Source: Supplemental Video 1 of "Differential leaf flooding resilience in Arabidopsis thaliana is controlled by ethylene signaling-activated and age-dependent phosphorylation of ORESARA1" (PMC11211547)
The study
The authors submerge whole Arabidopsis thaliana plants and examine how leaves of different ages respond, and what the gas hormone ethylene, low oxygen, darkness and senescence regulators contribute.

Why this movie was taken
It is part of the basic description of how a wild-type plant responds to flooding. One representative Col-0 plant, grown in short days to about the 10-leaf stage in a soil-filled pot, is completely submerged and photographed in colour with an ordinary camera. There is no fluorescent marker; colours are those of the plant itself. It is a single panel without visible labels, clock or scale bar; pots were 5.5 cm in diameter. The caption says dark, but the methods give very dim light (1 PAR) for filming. Images were taken every 30 min over 2 weeks; some frames in the file appear to be repeated, so the exact time per distinct frame is unsure. The paper numbers leaves by order of emergence (leaf 1 is oldest), but leaves are not numbered here.

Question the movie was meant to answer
How do the leaves of a rosette change during complete submergence, and do leaves of different ages differ in whether and when they change?

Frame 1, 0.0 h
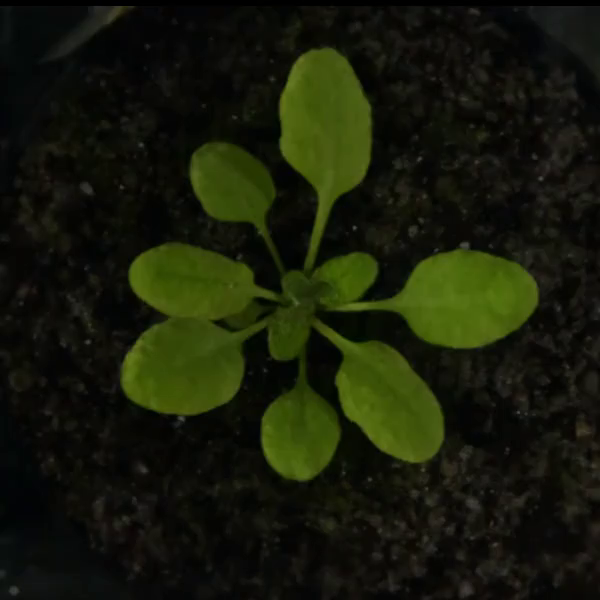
This Arabidopsis rosette is a graded series of leaf ages built by one shoot apex. The meristem is hidden at the centre among the smallest, still-expanding leaves, and successively older leaves sit further out on longer petioles. The two small, round blades on thin petioles are probably the earliest juvenile leaves, and the larger, more elongated ones are intermediate in age. Normally the mature blades export sugar to the young leaves, apex and roots, while oxygen and carbon dioxide pass through stomata and air spaces.

Water slows gas diffusion about ten-thousandfold, so submergence limits oxygen and carbon dioxide entry and traps the ethylene that the tissues make. In light this dim, photosynthesis can barely supply sugar or oxygen, and the plant must live on its reserves. A greyish, glinting film over the youngest leaves is probably air caught at the apex, a small, temporary gas store. The experiment asks whether all leaves bear this shortage equally, or whether some are dismantled by senescence, with chlorophyll loss as the visible readout, while others and the apex are spared.

At this starting point every true leaf is chlorophyll-rich and firm-edged, with no yellowing and no collapsed petiole. Only slight mottling at the tip of one large, rounded blade and a tiny dull blade between two petioles, probably a cotyledon, differ. Old and young leaves therefore start without visible senescence, although hormone and oxygen signalling could already be changing unseen.

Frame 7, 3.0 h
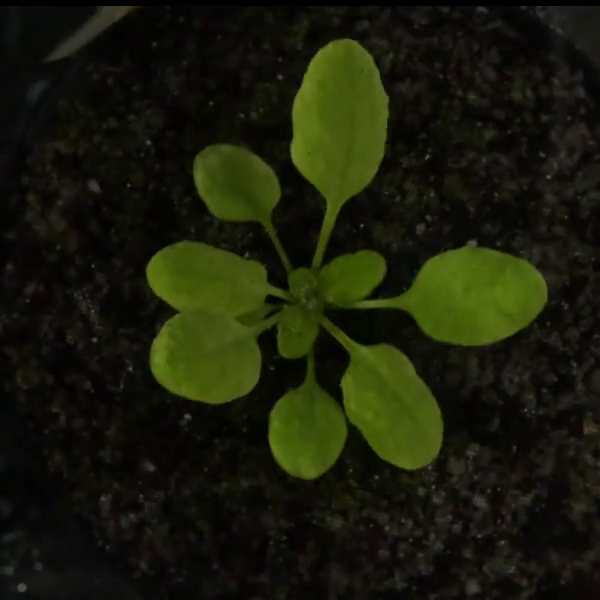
The rosette is changing leaf posture before it shows any sign of dismantling its leaves. One large, rounded blade swings steadily toward the centre and looks shorter along its length, so its petiole is probably lifting it. The neighbouring blade also draws inward, while the largest elongated blade swings sideways and looks slightly bigger, perhaps because it has risen toward the camera. Other blades barely move relative to the soil, so the response is not uniform.

In Arabidopsis, trapped ethylene and low light can both raise leaves by making cells on the lower side of the petiole elongate more than those on the upper side. Buoyancy of air-filled blades or a circadian leaf movement could contribute, and this plant alone cannot separate them.

The film over the apex, probably trapped air, has shrunk to a small glinting remnant, so any extra gas it held for the youngest leaves is running down. No leaf of any age has clearly lost chlorophyll or collapsed.

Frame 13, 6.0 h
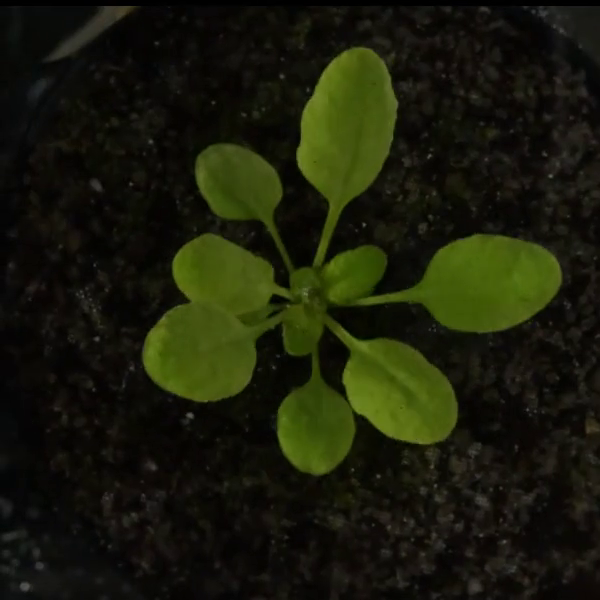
The rosette is still reorienting its leaves rather than dismantling them, and the movements now diverge from leaf to leaf. The blade beside the large rounded one keeps drawing inward and looks shorter along its length, as expected if its petiole is lifting it. An elongated leaf on the opposite side swings round and also looks foreshortened, while its neighbour's blade moves outward with almost unchanged size, so its petiole may be extending or changing angle. The small, probably oldest blades move much less.

The large rounded blade, however, now drifts slightly outward, so its earlier inward swing was not a steady one-way lift. Uneven growth around the petioles probably drives these turns, and ethylene or low light could promote it. The reversal makes a circadian or nutational component more plausible, although buoyancy could also shift the blades.

All blades remain firm, with no clear chlorophyll loss at any age, so leaf movement still precedes visible senescence.

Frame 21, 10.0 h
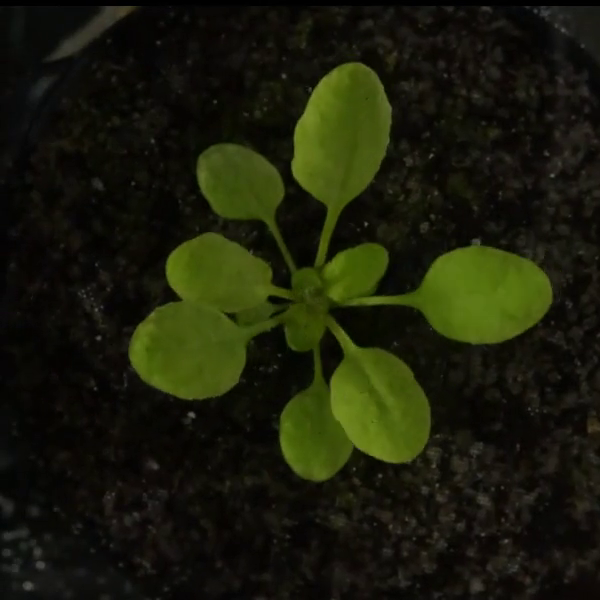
The younger and intermediate leaves keep reorienting while the oldest stay nearly still, so the capacity to move seems to depend on leaf age. The elongated leaf beside one of the small round blades first draws slightly inward, then swings sideways and outward until it overlaps that blade. Meanwhile the largest elongated leaf and another long-petioled leaf draw inward and look a little shorter, as if lifting. The large rounded blade continues outward, and its neighbour now reverses and joins it, exposing more of the tiny, dull blade between their petioles. That blade looks faintly net-like and sits low between the petioles, so it is probably a cotyledon already past its useful life.

Sideways swings and reversals suggest that faster growth or turgor change shifts from one flank of the petiole to another. Steady buoyant lift alone explains this poorly, whereas nutation or a circadian rhythm, perhaps modified by ethylene, fits better. The small, probably oldest leaves may have petioles that have largely finished elongating.

The true leaves remain firm, with no clear chlorophyll loss at any age. Living petiole cells therefore probably still have enough energy for growth or turgor adjustment.

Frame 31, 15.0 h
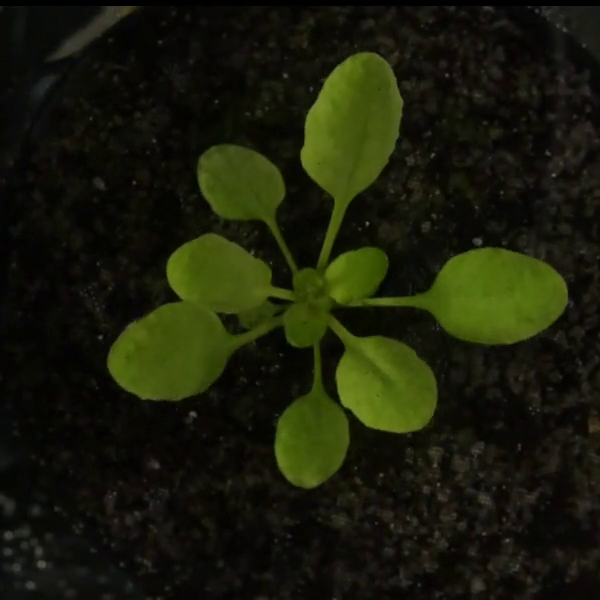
Several larger leaves have reversed direction, each on its own schedule, so the rosette is still moving its petioles without sign of breakdown in its true leaves. The elongated leaf that overlapped a small round blade first reaches further outward, then draws steadily in and swings off it. Its blade becomes markedly shorter along its length but keeps its width, which indicates upward tilting rather than shrinkage. Over the same interval, the largest elongated leaf and the other long-petioled leaf, both apparently lifting earlier, move outward again, while the large rounded blade simply continues outward. They may be lowering, or their petioles elongating; a view from above cannot distinguish these.

Simultaneous opposite movements argue against buoyancy or one synchronous circadian rhythm acting alone. Leaf-specific differential growth or turgor change is more likely, perhaps modulated by ethylene.

The two small round blades differ. One does not move, but the petiole of the other reaches about 5% further out, so at least one probably old petiole can still extend or change angle. The probable cotyledon already looks translucent, but no true leaf shows clear yellowing or collapse, so visible senescence of the rosette leaves has not begun.

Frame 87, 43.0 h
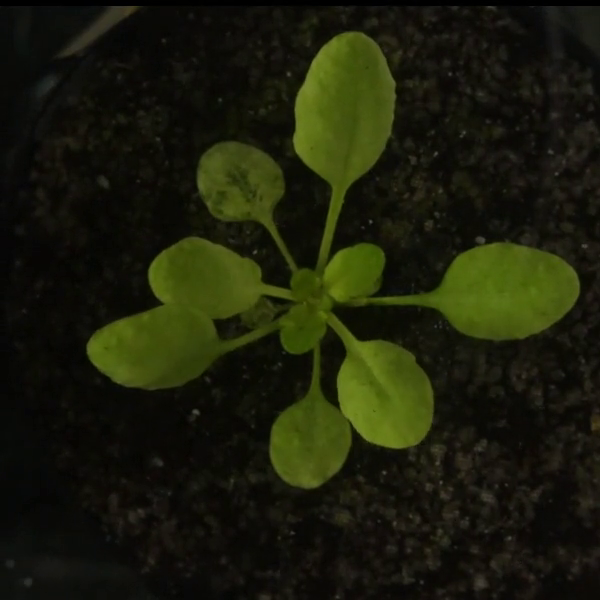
Leaf breakdown has now begun, and it starts in a leaf that is probably among the oldest. One small, round outer blade slowly loses greenness from about 18 h, develops dark, see-through patches from about 29 h, and by 43 h these merge across its middle. Chlorophyll loss therefore slightly precedes the patches. Soil showing through suggests cells losing membrane integrity and air spaces filling with water. Its petiole still holds. The other small round blade, perhaps of similar age, begins to dull only after about 30 h, so age does not fix the exact timing.

The large rounded leaf rolls sharply about its long axis between about 15 and 18 h, and its blade looks a quarter narrower. A glassy, curved outline appears at its raised edge as it rolls, probably a trapped gas bubble, and shrinks away by about 42 h. The bubble's buoyancy may have helped turn the blade, but the tilt outlasts it, so growth or twisting of the petiole probably contributes.

The intermediate leaves stay intact, and the young central leaves remain the richest in chlorophyll. Age-dependent senescence, probably promoted by ethylene and carbon starvation, fits this order; low-oxygen injury to a weaker leaf could also contribute. Nutrient export to the apex cannot be seen.

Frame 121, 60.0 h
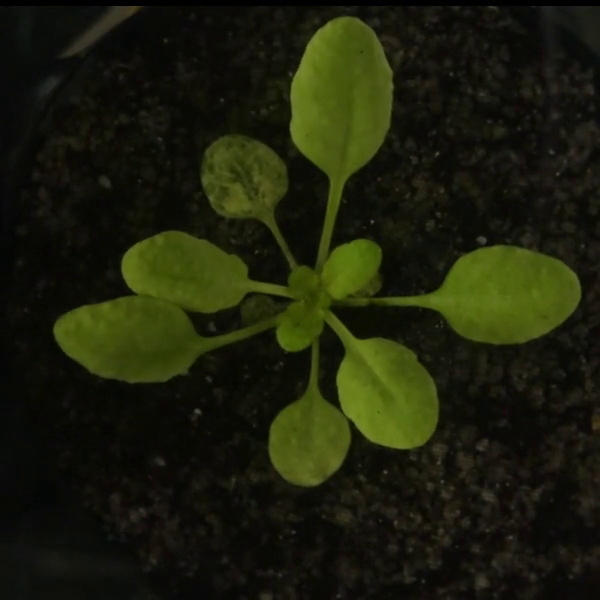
The breakdown of the affected old leaf is spreading through its own blade but has not reached the larger leaves. Its see-through patches extend from the middle toward the margins, and by 60 h they form a mesh around paler, yellowing islands, especially near the base. Chlorophyll loss and water-soaking of dying tissue probably overlap here. Developmental senescence in Arabidopsis usually advances from tip and margins inward, so this patchy, centre-out course suggests that local energy failure or flooding of air spaces adds to an age-dependent programme. The petiole still holds the blade up.

The other small round blade continues to lose greenness, faster than any larger leaf, but without comparable patches. Two probably old leaves are thus both declining, though in different ways and out of step.

The large rounded leaf, still tilted, and its intermediate neighbour move steadily outward, and their blades look longer at nearly unchanged width. This fits lowering, with some petiole elongation probable, because the rounded leaf's tip now reaches over a third further from the centre than at the start. Their petioles thus probably retain living, turgid cells. The young central leaves stay richest in chlorophyll. The probable cotyledon fades further, and a second tiny pale blade, probably its partner, shows beneath a central leaf on the opposite side.

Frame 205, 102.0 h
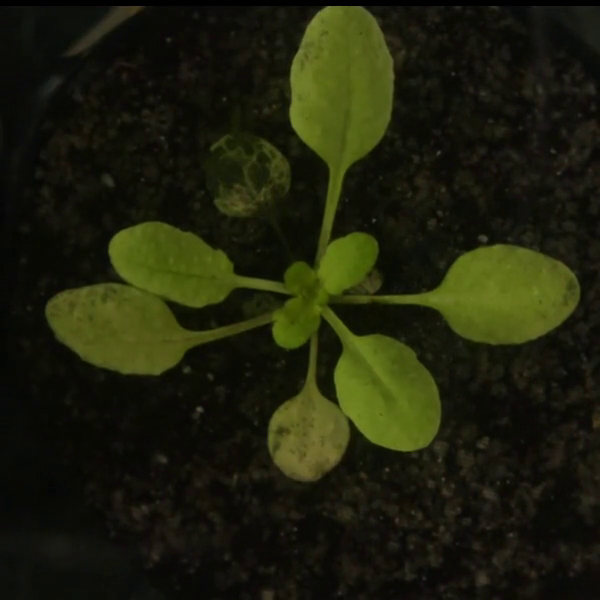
Leaf breakdown is now moving up the age series as a gradient. The first old leaf has lost most of its mesophyll integrity: clear areas merge, leaving a pale net, probably along veins. Its petiole darkens and turns translucent along almost its whole length between about 70 and 85 h, and the junction with the blade clears last, by about 100 h. Transport through it has therefore probably failed. The blade nevertheless stays in place, so its earlier posture need not have meant a sound petiole; water may support it.

The second small round leaf follows, already visibly yellow by about 75 h and developing dark spots from about 80 h. Next, the large rounded leaf, which has looked elongated since it tilted, pales and spots near its tip and margin, and two other large leaves begin spotting toward their tips by 88–102 h. This tip-first start resembles developmental senescence, with chlorophyll breakdown probably promoted by ethylene and carbon starvation, while the dark spots probably mark local cell death.

Two intermediate, probably younger leaves and the central leaves stay green, which fits protection of the apex, though nutrient transfer to it remains unseen.

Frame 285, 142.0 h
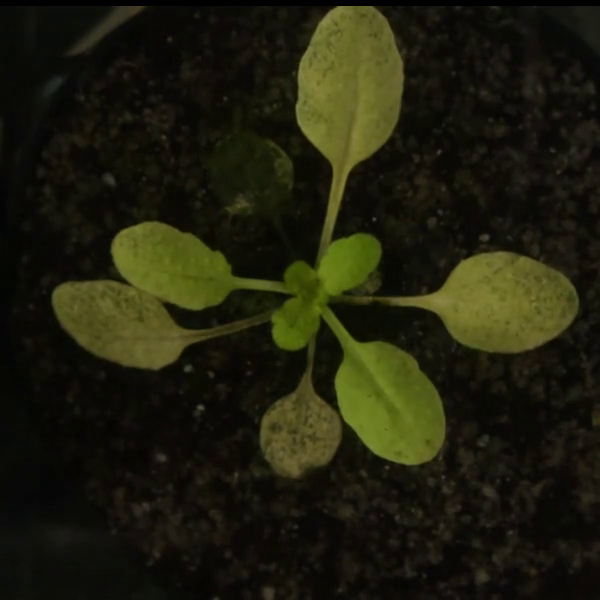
The plant keeps giving up leaves in sequence from older to younger, while the shoot apex is spared. The two large leaves that were only tip-spotted now lose chlorophyll across the whole blade, one clearly pale by about 122–128 h and the other following by about 135 h. Spots multiply from tip and margins into the blade only as it pales, so chlorophyll breakdown probably precedes much of the local cell death. One of these leaves also develops a darkening petiole, which may be impairing transport.

The leaves ahead of them in the sequence decay further: the second small round leaf and the first-affected elongated leaf turn brown and densely speckled, and the oldest loses almost all its pale net.

The two intermediate leaves now begin to pale, with spots near the tip by 142 h, so their earlier greenness was delay rather than immunity. The central leaves stay green but barely enlarge, which suggests survival with little growth. Ethylene-promoted, age-dependent senescence fits this order; export of nutrients to the apex remains unproven.

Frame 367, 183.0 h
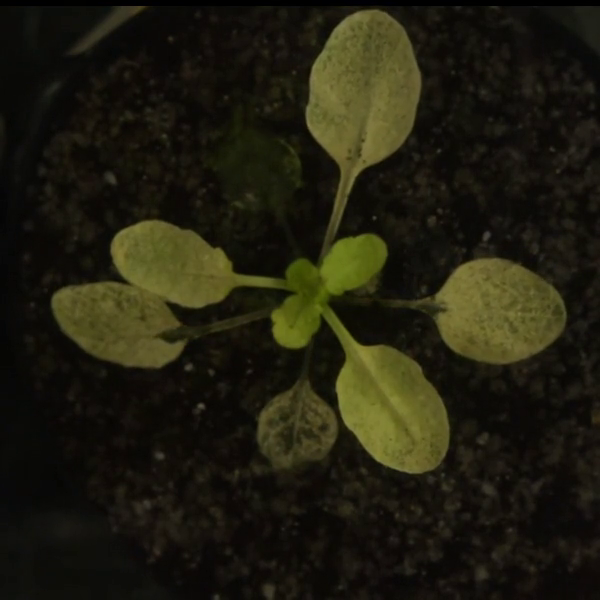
The senescence front has now passed through both intermediate leaves, leaving only the young central leaves rich in chlorophyll. The intermediate leaf beside the first-affected elongated leaf pales across its blade by about 162–170 h. Its counterpart follows by 176–183 h, with small spots spreading from the tip. Both keep firm, unbroken petioles, so nutrient export is still possible, though unseen.

In the leaves ahead of them, petioles are failing. Two elongated leaves develop dark, water-soaked spots where petiole meets blade, almost together at about 150–152 h, which widen into the blade base by 183 h while most of the pale blade stays opaque. The largest blade gains similar spots at its base only from about 178 h. Chlorophyll loss thus precedes this collapse, which probably reflects membrane failure and flooded air spaces, and would end export. The second small round leaf clears between its veins, as the oldest did, probably because tougher vascular walls outlast mesophyll, and its petiole clears too.

The two larger central leaves are losing greenness, mostly after about 160 h, and barely enlarge, so the apex region is declining later rather than thriving.

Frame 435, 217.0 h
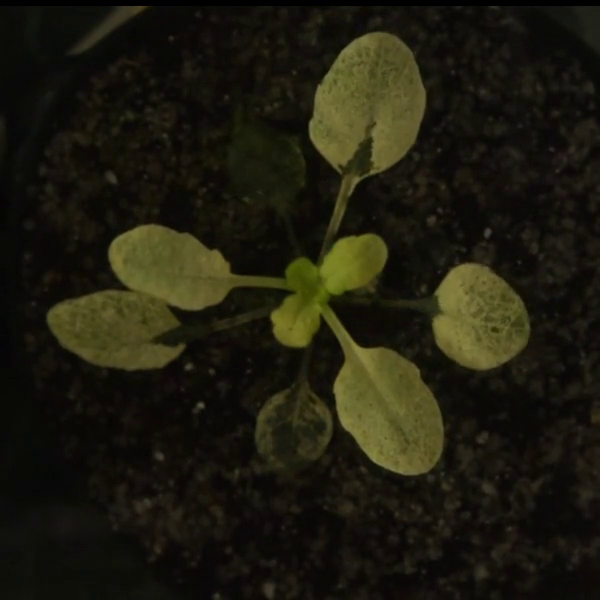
Senescence now takes the two larger central leaves, so their protection was a delay, and only the innermost is still largely spared. Both, already yellowing slightly, lose nearly all their remaining greenness across this interval, and the largest browns slightly at its tip by 211-217 h. The smallest leaf, nearest the hidden meristem, stays greenest. This fits an age gradient in which dwindling carbon reserves and ethylene probably overcome the restraint on senescence in progressively younger tissue. The last intermediate leaf finishes paling by about 195 h, yet its petiole stays opaque and unbroken.

In the largest, already pale blade, the basal spots merge by about 200 h and then advance along the midrib, probably as membranes fail and air spaces flood. One leaf with a collapsed petiole junction clears between its veins and foreshortens sharply after 205 h. Its blade is probably tilting or curling passively as support fails, unlike the early petiole movements. The second small round leaf clears further across its middle.

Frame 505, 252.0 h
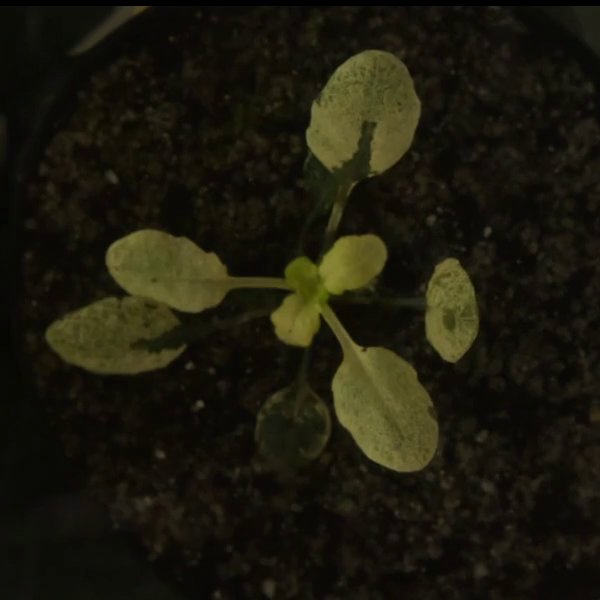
The plant is now losing the structural remains of its older leaves while senescence keeps closing on the apex. The oldest leaf, long dead and see-through, swings sideways between about 217 and 234 h until it lies partly beneath the largest blade. Its petiole has no visible living tissue, so this is probably passive drift or sagging; leaf movement this late is therefore no evidence of living petiole cells. The leaf with the collapsed petiole junction narrows quickly until about 234 h and then holds its posture, while a clear spot in its blade enlarges.

In the largest blade the water-soaked zone advances along the midrib and sideways across the base, and its petiole clears in patches, so transport there is probably failing. The darkened petiole of another elongated leaf fades almost from view. The two intermediate leaves still have opaque petioles despite pale blades.

The two larger central leaves yellow further. The innermost stays greenest but does not visibly expand, so persistent colour suggests delayed senescence without proving that the meristem is alive.

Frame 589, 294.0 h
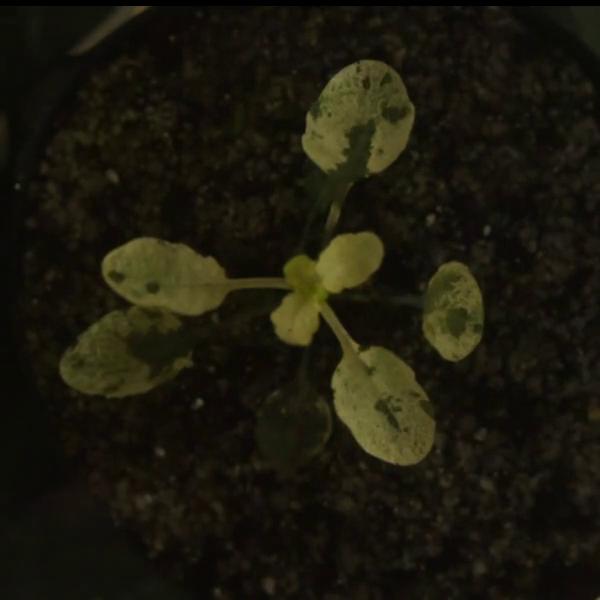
The second stage of leaf death, tissue collapse, has now reached the two intermediate leaves, roughly 90 h after they paled, and the innermost leaf loses its own greenness. Dark, water-soaked spots enlarge in one blade, near the midrib from a speck already present at about 252 h and near the tip from about 268 h. A patch along its counterpart's midrib spreads from about 270 h. Both petioles stay opaque, so collapse can begin locally inside a blade and need not spread from a failed petiole, as it seemed to in older leaves. Membranes probably fail once reserves are exhausted, letting air spaces flood; microbial decay could contribute.

The largest blade likewise gains separate patches toward its tip and margins by about 272 h. In the first-affected elongated leaf, the collapsed base widens greatly while the blade swings away from its neighbour, probably passively. The second small round leaf loses almost all its remaining pale tissue.

The innermost leaf, clearly greener than its neighbours at the start of this interval, yellows until it nearly matches them by 294 h. Only a speck of tissue beside it at the shoot apex stays distinctly green. The central leaves remain intact but show no clear growth, leaving meristem survival unresolved.

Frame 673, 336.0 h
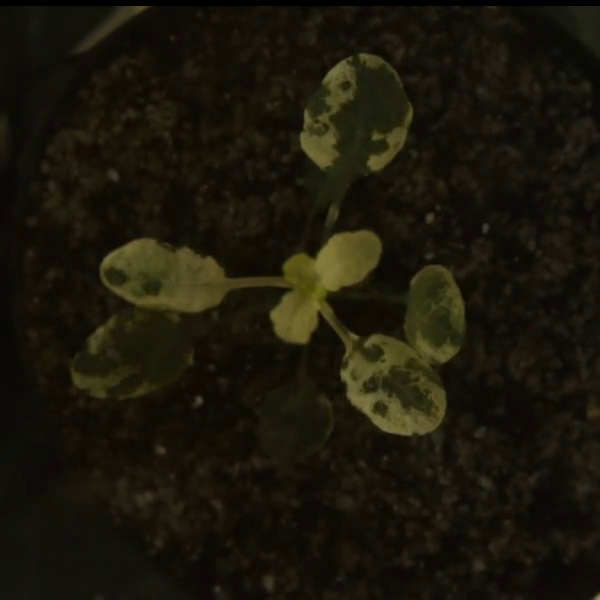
By two weeks, tissue collapse dominates the older and intermediate leaves, while the central leaves, including the innermost, are yellowed but intact. In the largest blade, water-soaked patches merge from midrib to tip by about 322 h, leaving pale islands mainly at the margins, and the leaf with the collapsed petiole junction clears almost throughout. The intermediate leaves diverge: one's spots enlarge only slowly above an opaque petiole, while its counterpart's patches multiply and join. That counterpart's petiole darkens near the blade, and the blade foreshortens, mostly after 308 h, probably tilting or curling as turgor fails. The cleared neighbour drifts against it, probably passively.

The larger central leaves, pale for over 110 h, still lack such patches, although intermediate leaves collapsed roughly 90 h after paling. Yellowing and collapse are thus separable, and younger leaves may delay both. The innermost leaf is now darker but hardly greener than its neighbours, and the small green speck at the apex has almost faded, so no leaf has escaped chlorophyll loss. Age-graded senescence fits this order, but its ethylene dependence, nutrient export and meristem survival remain untested here; regrowth after draining would reveal survival.

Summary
The submerged rosette has little light for photosynthesis, slow gas exchange and probably trapped ethylene, so it must live largely on reserves. It loses its leaves one after another instead of all at once. For about the first 15 h the larger leaves swing and tilt, each on its own schedule, while the true leaves stay intact; one then rolls at 15–18 h as a probable gas bubble shows at its edge. From about 29 h a small round outer leaf, probably among the oldest, breaks down. The second small round leaf is visibly yellow by about 75 h, a large leaf pales by 102 h, two more pale by 122–135 h, and the intermediate leaves follow by 162–183 h. The larger central leaves lose greenness from about 160 h and are yellow by 217 h; the innermost follows by about 294 h. Pale blades later become water-soaked, probably as membranes fail and air spaces flood. At 336 h the central leaves are yellowed but intact. This order fits age-graded senescence, probably promoted by ethylene and carbon starvation. Times are nominal because some frames may repeat.

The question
The movie answers clearly that leaves change at different times, and partly that age sets the order. Leaves first move, then lose chlorophyll, and the older ones later collapse. At 102 h the first old leaf is a pale net, the second is yellowed and spotted, and the intermediate and central leaves remain green. By 217 h the intermediate leaves have paled, the larger central leaves are yellow and only the innermost is clearly green; by 336 h it too has lost nearly all its greenness. All ages eventually change, so youth delays loss without preventing it. Age is inferred from position and shape in one plant, with no unsubmerged control in equal light, so the movie cannot separate flooding from near-darkness or show ethylene's role. In other work, submergence activates ethylene signalling in leaves of all ages while senescence starts in old ones, so ethylene alone need not set the order [PMC13591405].

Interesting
1. Chlorophyll loss and tissue collapse are separable. Intermediate blades became water-soaked roughly 90 h after paling, while the larger central leaves stayed free of such patches for over 110 h. Younger cells may preserve membranes longer, or simply hold more reserves. I am confident of the delay, less of its cause. Ion leakage, viability stains and sugar measurements by leaf age would test this.

2. The two small round leaves, perhaps a similar-aged pair, began to pale roughly 25 h apart but became mostly see-through about 90 h apart. The first broke down from its middle, with collapse close behind paling; the second yellowed fully first. The first may have suffered local energy failure or injury on top of senescence. Confidence is low with one plant. Tracking numbered leaves in many plants, with oxygen microsensors and senescence reporters, would test it.

3. Early leaf movements reversed and were out of step, and the small outer leaves moved least. Leaf-specific growth or turgor changes may persist under energy shortage, but gas can matter too: one blade rolled as a probable bubble appeared at its edge, and stayed tilted after it vanished. The movements are clear; their cause is uncertain. Side-view imaging of ethylene-insensitive and clock mutants, with degassed water and air controls in equally dim light, would help separate ethylene, clock and buoyancy.

